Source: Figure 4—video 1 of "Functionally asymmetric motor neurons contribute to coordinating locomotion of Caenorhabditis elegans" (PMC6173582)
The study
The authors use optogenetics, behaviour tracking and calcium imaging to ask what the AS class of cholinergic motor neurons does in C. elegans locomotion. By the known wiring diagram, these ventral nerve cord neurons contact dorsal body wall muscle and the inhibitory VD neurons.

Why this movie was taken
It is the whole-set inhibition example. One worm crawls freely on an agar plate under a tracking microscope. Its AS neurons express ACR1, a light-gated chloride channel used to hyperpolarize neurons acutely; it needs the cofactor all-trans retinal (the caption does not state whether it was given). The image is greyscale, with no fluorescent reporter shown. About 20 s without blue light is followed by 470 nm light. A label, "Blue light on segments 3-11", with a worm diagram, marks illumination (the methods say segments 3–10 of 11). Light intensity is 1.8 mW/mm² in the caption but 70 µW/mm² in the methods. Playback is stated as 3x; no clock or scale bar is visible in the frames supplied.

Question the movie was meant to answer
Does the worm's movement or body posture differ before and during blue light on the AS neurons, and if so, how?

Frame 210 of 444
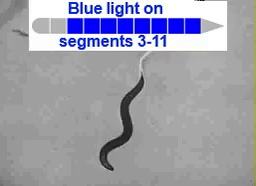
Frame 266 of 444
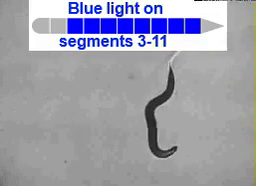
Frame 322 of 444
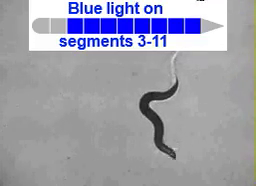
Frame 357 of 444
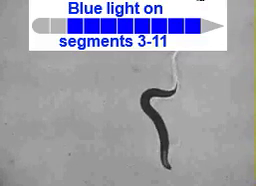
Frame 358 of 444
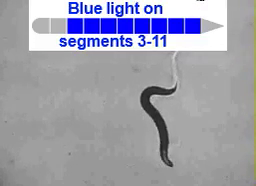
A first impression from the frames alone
Unlit head is held in a hook for several normal half-cycles. Seen: the head keeps swinging after the trunk stalls, then holds a hook toward the mid-body bend's concave side for about 58 frames, against a half-cycle of about 11. It then unhooks within a few frames. Inference: a region outside the nominal light becomes locked and then freed, which suggests a two-state head circuit whose switch depends on trunk or neck input. Stray light on anterior AS cells or a behavioural pause could also do it.

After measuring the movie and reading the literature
One worm held its neck bent once
While light silenced its AS motor neurons, one worm kept its neck bent to one side once, for about 5.6 seconds instead of the usual one; the cause is untested, and a pull from the silenced region beside the bend is only slightly likelier than a chance pause.

Before light the worm crawls with a regular wave, its neck bends alternating about every 8-14 frames. Blue light on the AS neurons stalls the trunk. The head makes weak swings, then the neck bends to one side and stays there for 59 frames, about 5.6 s on the caption's timing. Equally strong bends before light last at most 8 frames. The result survives most choices of window and threshold. It is not a video freeze: the mid-body bend deepens from 44 to 121 degrees meanwhile. So the sighting is real, once, in one worm.

The two-state reading is not supported. The hook straddles the front edge of the light: its apex is at 17-18% of body length, the nominal edge at 18-21%, and a third to over half of the bend lies behind it. Its release, at most 105 degrees in six frames, is within the normal range, which reaches 149. Its depth is close to the deepest normal bends. Nothing here needs a special switch.

What caused it was not tested. The likeliest single account is local. AS neurons excite dorsal muscle and, through VD neurons, restrain ventral muscle. The authors report ventral contraction when AS neurons are silenced and dorsal head bias when they are activated. The hook bends the same way as the mid-body bend that later coils. But several measurements speak against a simple bias. Before the hook the lit animal's neck leaned slightly the other way, and afterwards swings to both sides returned. The lit region just behind the hook bent the opposite way. Lighting segments 3-4 alone gave no hook. In the histamine movie the held anterior bend opposes the mid-body bend. The hook also ended with the light on. Whether the hook side is ventral cannot be seen. A spontaneous pause or failed turn in a stalled worm is almost as likely, and stray light on head neurons is not excluded.

None of the three other ACR1 movies shows such a hold, but they light other segments, so repeatability is not testable here.

The paper already reports reduced head movement, plotted for 37 animals, without scoring hooks; its example kymograph shows a head that keeps alternating. Others have shown that blocking the neck alters head rhythm (PMC5780042) and have modelled the head as a threshold switch (PMC8560089). What is left as new is one prolonged neck bend, a minor unreplicated detail.

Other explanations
(a) Spontaneous pause, search bend or failed turn in an animal that cannot advance, about 0.35. FOR: 1 event, normal depth and exit rate, no steady bias outside it, coil later. AGAINST: no comparable hold in the pre-light part of 4 of 4 ACR1 movies.
(b) Stray or misplaced light on head cholinergic cells carrying the tool, about 0.13. FOR: head and tail expression is stated; HisCl1, which also affects cholinergic neurons outside the cord, gives long anterior holds. AGAINST: head swings again under constant light. The light pattern is not visible, so not excluded.
(c) Two-state head circuit switched by trunk or neck input, about 0.07. FOR: a flat hold between two swings, including the unlit part. AGAINST: one event, normal exit rate and depth, bend partly in the lit zone.
(d) Repeated frames or tracking error: excluded.

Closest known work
Nearest: PMC6173582 (source; opened): same experiment, reports reduced head motion and ventral contraction. Left as new: one prolonged neck bend in one worm.
PMC5780042 (opened, passages): inhibiting neck muscle, cholinergic or B motor neurons uncouples head and tail; neck muscle inhibition lowers head frequency. Same: a block behind the head alters head rhythm. Differs: not AS; no one-sided hold in the passages read.
PMC8560089 (opened, passages): head rhythm modelled as a threshold-switch oscillator, so a two-state head idea is already in print. Differs: brief muscle inhibition with recovery.
PMC5030097 (opened, passages): coils and turns as body wave plus head-curvature pulse. Differs: animals without AS inhibition.
PMC6325537 (opened; keyword passages gave nothing on prolonged bends).
PMC6736843 (abstract only): RIS stop neuron holds posture; here the body bend kept deepening.

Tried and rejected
Frozen or duplicate frames: rejected. Snap-like release: rejected. Bend confined to unlit head: rejected. Steady one-sided neck bias under light: my first argument, that opposite-side bends stay shallow, is withdrawn because bends to both sides are shallow outside the hook and the mean before it is on the other side. Repeat in other ACR1 movies: none. Tip angle 1 too noisy to use. Midlines fail after about frame 385, so the later hook is by eye. HisCl1 midlines fail when head and tail touch and only every third frame was kept.

